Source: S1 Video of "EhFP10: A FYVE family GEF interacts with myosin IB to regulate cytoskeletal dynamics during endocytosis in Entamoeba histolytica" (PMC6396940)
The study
The authors look for partners of myosin IB, the only unconventional myosin of this intestinal parasite, and study EhFP10, a Rho guanine nucleotide exchange factor with a FYVE domain (a type of domain known to bind the membrane lipid PI3P). They use binding assays, a crystal structure, and imaging of fixed and living cells.

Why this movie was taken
It is the basic live description of where EhFP10 is in proliferating trophozoites (the motile, feeding form) under normal conditions, with no red blood cells or labelled medium mentioned. The cells express EhFP10 tagged with GFP at its N terminus (green); there is no other marker. Single panel, confocal time-lapse on a glass-bottom dish at 37°C. 50 frames; the printed clock runs from 0.00 to 4.90 s, about 0.1 s per frame, although the methods state 500 ms intervals, so the true interval is unsure. Scale bar 10 µm.

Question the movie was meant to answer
Where is GFP-EhFP10 in a living trophozoite, and does its distribution change over time as the cell changes shape?

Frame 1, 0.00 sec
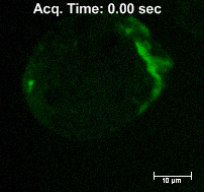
The system is an Entamoeba histolytica trophozoite, an amoeba that crawls and feeds by continually remodelling the actin cortex beneath its plasma membrane. In eukaryotes generally, Rho GEFs load Rho GTPases with GTP, and the active GTPases then direct actin assembly and contraction. Class I myosins such as myosin IB tie actin to membrane. EhFP10 carries a GEF domain and a FYVE domain, so it could act at the cortex, on PI3P-bearing vesicles, or both. The movie asks which of these places it occupies, and whether it moves as the cell changes shape.

At the start, the cell is strongly polarised: GFP-EhFP10 is concentrated in a patchy cortical band along one side, while the interior, and most of the remaining edge, is dim. From the brightest stretch, a fainter protrusion about 5 µm long juts outward, so EhFP10 is enriched where the surface is irregular. A small isolated spot sits near the opposite edge; it could be a vesicle or a cortical patch.

The band probably marks active cortex at a pseudopod or bleb, with the bright line perhaps an older cortex at its base. A folded, retracting rear would look similar, and stacked membrane alone could raise the signal. One frame cannot show direction, nor does GFP report GEF activity.

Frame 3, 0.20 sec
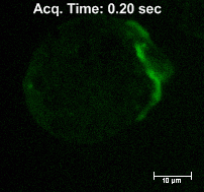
The trophozoite is reshaping its EhFP10-rich side while keeping its polarity. The narrow protrusion has spread into a broader, dimmer bulge, yet GFP-EhFP10 stays concentrated in the line along its inner side. This favours the bleb reading somewhat: in blebbing amoebae, pressure lifts membrane off the cortex and the old cortex stays behind as an inner band. If so, most EhFP10 is probably held by that cortex, and the thinning signal in the bulge reflects dilution or spreading. A sheet folding through the focal plane could look the same.

The lower part of the band has slid about 2 µm along the cell edge, while its upper end has barely moved, so the band is deforming or flowing rather than drifting with the cell. Above it, the patchy EhFP10 has become a smoother arc at the outer edge. The isolated spot opposite has steadily faded, consistent with a vesicle leaving focus or a patch dispersing. With the interval unsure, speeds remain uncertain.

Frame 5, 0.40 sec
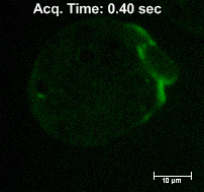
The trophozoite is probably inflating a bleb while EhFP10 shifts from the old cortex to the new edge. The bulge has become a dim, rounded chamber, at least as bright as the cytoplasm and clearly brighter than the medium, so it is part of the cell body. Its rim now carries GFP-EhFP10 along both flanks: the outer arc has crept down one side, and a distinct branch has formed at the base of the other. Meanwhile the inner band has faded in its middle and stays strong at its ends. In other blebbing cells, actin reassembles under bare membrane as the abandoned cortex dissolves. EhFP10 may follow that renewal, though a change of focus could mimic it.

The opposite edge has moved about 1 µm toward the bulge, so the EhFP10-rich side is probably the front, unless the whole cell is drifting.

The isolated spot has left its place at the cell edge. A spot now lies about 2 µm further in, relative to the cell body, against a dark, round, probable vacuole. It may be the same structure moving inward or a second one entering focus, and it suggests EhFP10 on vacuolar membrane, perhaps through PI3P, or on a neighbouring vesicle.

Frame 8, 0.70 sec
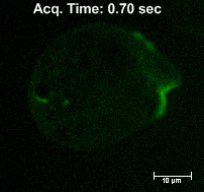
The trophozoite is merging the bulge with its body: the inner band of GFP-EhFP10 has faded progressively into a diffuse haze. That fits an abandoned cortex coming apart and releasing EhFP10 into the cytoplasm, although a tilted sheet leaving focus would look similar.

EhFP10 has not coated the whole new edge. The bulge's far margin stays dim, and the outer arc has shrunk to two weak patches, so my earlier idea of a general shift to the new edge holds on one flank only. There the branch has strengthened and now runs continuously from the concave notch to the bulge tip. EhFP10 is probably retained where cortex bends or contracts, though folded membrane could contribute. The bulge is barely growing, and the cell outline and vacuole have shifted together by about 1 µm, which suggests whole-cell drift.

The vacuole's EhFP10 spot has lengthened into a crescent along its margin, strengthening the vacuolar-membrane reading. A separate spot, possibly a vesicle, has appeared about 5 µm deeper inside.

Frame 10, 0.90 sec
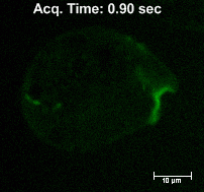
The trophozoite is now moving bodily away from its EhFP10-rich side: the outline, vacuole and inner spot have shifted together by about 2 µm. The bulge tip lags slightly, so this side may be the trailing end, perhaps a contracting uroid, and my earlier call that it is probably the front looks weaker. On the printed clock, this is about 10 µm/s, far too fast for crawling, so passive drift or a longer true interval is likely.

GFP-EhFP10 stays on the same cortical band as it deforms. The branch has arched and its tip has hooked over, deepening the notch, while the signal remains strong and continuous. That supports retention on bent, probably contractile cortex, without excluding folded membrane. The outer patches have dimmed, and the inner haze has narrowed into a streak, so the old cortex may not have fully dissolved.

The vacuole's crescent, now brightest at its inner end, has travelled with it, as expected for attached membrane.

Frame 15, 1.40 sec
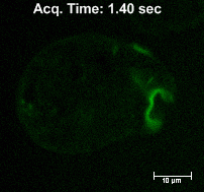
The trophozoite is shaping its EhFP10-rich cortex into an open cup, probably an early endocytic, perhaps macropinocytic, cup. The lower end of the GFP-EhFP10 band thickened first and then curled outward, while the upper hook lengthened and bent down. Together they now flank a dark space about 6 µm wide. This makes my contracting-uroid reading less likely, although a folding rear or two neighbouring blebs could look similar.

In other amoebae, actin builds the cup walls and class I myosins link them to membrane, so a Rho GEF here could promote that assembly. The cup has not closed, and its base moved inward by about 2 µm together with the cell body while the upper arm lagged, so drift may contribute to its depth.

EhFP10 also strengthened in a separate 5 µm cortical streak, reversing the earlier dimming. The vacuolar crescent broke into faint spots and the deeper spot faded, through dispersal or loss of focus.

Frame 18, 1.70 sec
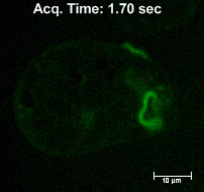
The trophozoite is narrowing the mouth of its EhFP10-rich cup, which supports the endocytic reading. The upper arm has swung inward and down as its GFP-EhFP10 signal dimmed, while the lower lip has lengthened and curled up. They now nearly surround a dark space about 3 by 7 µm, with only faint signal across the outer side, so sealing is not shown. A fold or two touching protrusions cut by the focal plane would look similar.

The base moved about 2 µm inward while the opposite cell edge moved less than 1 µm and the lower lip stayed put, so the cup truly deepened and drift explains less than I suggested. EhFP10 remains strongest on the base and lower wall, where it could promote Rho-driven actin assembly, though its activity is not measured.

The separate cortical streak has brightened and lengthened to about 7 µm, so EhFP10 is accumulating at a second cortical site too. A diffuse patch has emerged deep in the cytoplasm, perhaps an endosome cluster slightly out of focus.

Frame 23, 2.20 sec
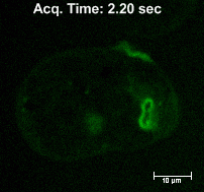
The trophozoite has probably enclosed its endocytic cup: EhFP10 now forms a complete outline around a dark lumen, with dim cytoplasm and a faint cell edge about 6 µm beyond it. The faint outer side filled in progressively as the upper and lower walls joined, so the structure looks like a macropinosome lying inside the body. One optical section cannot show sealing, as a neck above or below could remain, and a folded sheet of old cortex is still possible.

The compartment is also narrowing, and its walls have just come together at a waist, leaving two small lumens. Contractile actin retained around it could squeeze it, losing fluid through an unseen opening or separating it into two; a shift of focus could also shrink it. Persistent EhFP10 suggests it stays beyond cup formation, on actin or PI3P-bearing membrane.

The separate cortical streak has lengthened to about 11 µm, with its upper end broadening outward, perhaps another protrusion beginning. The deep patch has brightened and remains unidentified.

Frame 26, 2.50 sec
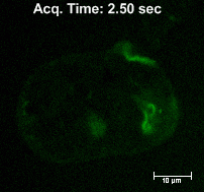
The trophozoite is losing EhFP10 from the enclosed compartment unevenly. The outer wall of the lower half blurred first, then the upper ring opened on its inner side, leaving a hook, a thin line and a compact lower knot. The lumen looked continuous again just after the waist appeared, so my suggestion that it had separated into two was premature; most of its lower half has since collapsed or left focus.

The cytoplasm between this structure and the nearby cell edge has become slightly brighter, while cytoplasm at the far end has not, as if EhFP10 were being released locally from a macropinosome shedding its coat. In the paper's companion movie with labelled medium, the same band, cup and ring sequence traps that medium, and the ring then loses EhFP10 while its lumen stays in view. Other work saw the actin envelope of E. histolytica macropinosomes come off after closure (PMC5986921, PMC11560011), so EhFP10 may leave with the actin. A small spot beside it has sharpened, possibly a vesicle.

At the second cortical site, the broadened end has swelled into a dim bulge about 4 µm across, while EhFP10 stays strong along the adjoining, straighter band, suggesting a new bleb or pseudopod. Most structures shifted together by 1–2 µm, so drift continues.

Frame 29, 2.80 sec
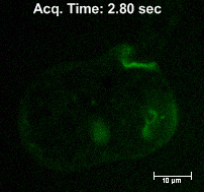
The trophozoite continues to clear EhFP10 from the internal structure while some gathers at the cell edge beyond it. The lower knot and thin line have faded steadily and the hook more slowly, the cytoplasm outside them has brightened further, and the nearby edge carries a broad cortical crescent about 9 µm long. That order fits a macropinosome losing its coat into the local cytoplasm, with fresh cortex forming at the cell edge. Old cortex dissolving behind a bleb would fade in a similar way, but it would not begin as a cup open to the medium, as this did. EhFP10 from the dismantled coat may be reused at the edge, but the frames cannot trace it, and a focus change could contribute.

At the second site, the body and band base moved about 2 µm away from the protrusion while its tip moved less than 1 µm, so the bulge has lengthened, partly through lag. EhFP10 stays strong on the band, which has pivoted to meet the bulge at a sharper corner, consistent with retention on bent or contractile cortex. The deep patch travelled with the body and persists, so it is a stable internal pool, still unidentified.

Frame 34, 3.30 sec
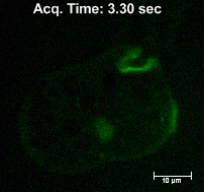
The trophozoite has finished clearing the internal structure and is concentrating EhFP10 at the cell edge beyond it. The hook and knot faded to nothing first, then the surrounding haze began to thin while the nearby crescent sharpened into a bright cortical line about 8 µm long. EhFP10 shed from the probable macropinosome may pass through the cytoplasm to this new cortex, but the line could equally draw on the wider cytoplasmic pool, and the compartment itself may have left focus or lost only its coat.

At the second site, the cortex is folding into a cup, much as the first did. The bulge has leaned over the band while the band's far end curled outward, and the base sank about 1 µm, leaving a space as dark as the medium with a mouth about 4–5 µm wide. The space is therefore probably open to the outside, and the bulge is one wall of a cup rather than a lone bleb or pseudopod. EhFP10 is strongest at the base, where a Rho GEF could promote actin assembly or contraction, though neither is measured. The deep patch persists.

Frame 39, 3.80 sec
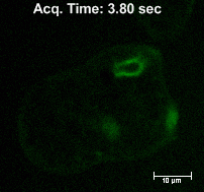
The trophozoite has probably enclosed its second cup, repeating the first site's sequence. The two EhFP10-rich arms converged until their tips met, then the closed outline sank about 1 µm as dim cytoplasm and a faint continuous cell edge spread outside it. It now surrounds a dark lumen about 5 µm long. Seeing the lips of an open cup meet before the structure became internal favours a macropinosome, and the companion movie with labelled medium shows rings of this kind holding that medium. Sealing is still unproven here, because a neck could remain above or below the section.

GFP-EhFP10 stays on the ring while haze outside it thins, and the inner end has begun to dim, perhaps the start of the uneven clearing seen before. Retention could involve actin, PI3P or both; in E. histolytica, PI3P is found at the base of feeding cups and then on phagosomes (PMC7409237).

The cortical line at the first site has become a shorter patch about 3 µm thick, at a sharper corner of the cell, perhaps cortex gathering or tilting into the focal plane. The deep patch has dimmed, consistent with partial loss of focus.

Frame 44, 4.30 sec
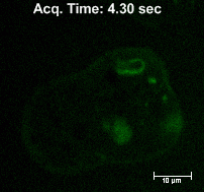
The trophozoite is clearing EhFP10 from the second enclosed compartment, again unevenly. The inner end and upper wall are losing GFP-EhFP10 first and haze fills that half of the lumen, while the lower wall and outer curve persist. The outline has kept its length of about 8 µm, so the coat is fading rather than the compartment shrinking. Actin disassembly or loss of a membrane lipid could release EhFP10, and a tilting wall could mimic this.

Two distinct spots and a fainter one have appeared between the compartment and the first site, the brightest near the compartment. They are probably small endocytic vesicles, possibly carrying PI3P, but no budding is visible.

At the first site, the cortical patch has spread and dimmed as the sharp corner rounded, suggesting that EhFP10-rich cortex is relaxing or dispersing. Meanwhile the deep patch has brightened into an oval about 5 by 7 µm, so its dimming was probably loss of focus. Its uniform fill makes an obliquely cut compartment or the nucleus plausible, and a focal shift may contribute throughout.

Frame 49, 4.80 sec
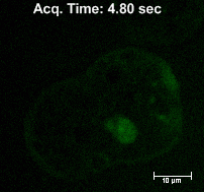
The trophozoite has nearly stripped EhFP10 from its second compartment while the cell edge between the two sites bulges outward and becomes enriched. The compartment's upper wall faded first and the longer-lasting lower wall followed, leaving at most a faint outline around a small dark space. This fits a macropinosome shedding its coat, but departure from focus remains possible. The deep compartment or nucleus stayed bright, so bleaching alone cannot explain the loss.

As the coat faded, the nearby flank pushed out by about 3 µm, changing from nearly straight to convex, and gained a broad EhFP10 band about 8 µm long. The neighbouring first-site edge hardly moved, so this is local protrusion rather than drift. EhFP10 may be recycling to newly assembling cortex, though its source cannot be traced.

The brightest spot dimmed steadily as others emerged nearer the first site, consistent with vesicles crossing the focal plane or exchanging EhFP10. Overall, EhFP10 repeatedly redistributes as the cell surface changes shape.

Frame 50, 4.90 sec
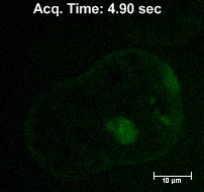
The trophozoite keeps EhFP10 on its newly bulged flank, with only small changes in this last interval. The GFP-EhFP10 band remains broad and similarly bright and has shifted along and outward with the flank by at most about 1 µm, so this looks like continued cortical retention rather than a new burst of recruitment. The notch between the cell's two lobes has become shallower again and stays dim. It was similarly shallow shortly before the last note, so this is a brief fluctuation of a soft edge, probably passive, rather than a directed relaxation.

Of the small spots, the one closest to the band is lost, the middle one persists, and the one nearest the first site has lengthened to about 3 µm, as a deforming vesicle or two adjacent vesicles might. The deep oval and its small attached lobe are unchanged, still consistent with a nucleus or compartment.

The movie thus shows a dynamic cortical and internal distribution, but leaves unresolved whether PI3P, actin or myosin IB recruits EhFP10.

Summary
The trophozoite repeatedly remodels its surface, and GFP-EhFP10 concentrates where that surface folds. Rho GEFs in general activate GTPases that direct actin assembly and contraction, so EhFP10 probably helps shape this cortex, though no activity was measured. At 0.00 s EhFP10 forms a patchy band along one side of the cell, with a small protrusion that swells into a cytoplasm-filled, bleb-like bulge. The band bends (0.90 s), opens into a cup as dark inside as the medium (1.40 s), and becomes a closed outline in the optical section inside the cell (2.20 s). EhFP10 then leaves this structure (2.50–3.30 s) while the edge beyond it becomes enriched. A second cortical site follows the same order: cup at 3.30 s, closed outline at 3.80 s, clearing at 4.30–4.80 s, then an enriched, bulging flank. Small internal spots come and go. The outlines are very probably macropinosomes: in the paper's companion movie with labelled medium, the same band, cup and ring sequence traps that medium. Each outline here loses its coat about 12 frames after closing, which is about 1.2 s on the printed clock. The companion movies' clocks step by 0.5 s, as the methods state; if that applies here, all events took about five times longer.

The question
The movie answers the question largely. EhFP10 is not evenly spread: it occupies limited stretches of cortex (0.00, 0.90 s), cup walls and enclosed outlines (2.20, 3.80 s), possible vesicles or vacuolar membrane (0.90, 4.90 s) and a deep oval, with weak signal in the cytoplasm. The distribution clearly changes over time, and its strongest sites change along with local folding, enclosure and bulging. The link is not strict, since the cell edge that spread outside the second cup by 3.80 s carried only faint signal. One cell, one optical section, drift and no membrane or actin marker leave open sealing in this cell, cause and effect, and what recruits EhFP10.

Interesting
First, EhFP10 coats two successive enclosed outlines and leaves each unevenly, one part before another. In the companion movie a ring lost its EhFP10 in about 3 s while its medium-filled lumen stayed in view, so coat loss there is real and not a focus change. In E. histolytica, actin covers new macropinosomes and then comes off (PMC5986921), after which PI3P is proposed to act (PMC11560011). EhFP10 may therefore follow actin rather than PI3P; this is a guess. Imaging EhFP10 with actin and PI3P markers would test it.

Second, as each outline fades, nearby cell edge gains EhFP10 (2.80–3.30 and 4.80 s), and at the first site the cytoplasm between them brightens first. A limited pool may be reused at new cortex. The timing is suggestive, but transfer is a guess. Photoconverting EhFP10 on one outline and following it would test this.

Third, a deep oval of about 5 by 7 µm with an attached lobe is filled rather evenly, unlike the rimmed outlines, and nothing like it was evident in the companion movies. It may be the nucleus or an obliquely cut compartment; confidence is low. Another FYVE protein of this parasite, EhFP4, prefers PI4P, a lipid also found in its nucleus (PMC7409237), so lipid binding there is conceivable. A DNA dye, z-stacks and a GFP-only control would distinguish these from passive GFP accumulation.

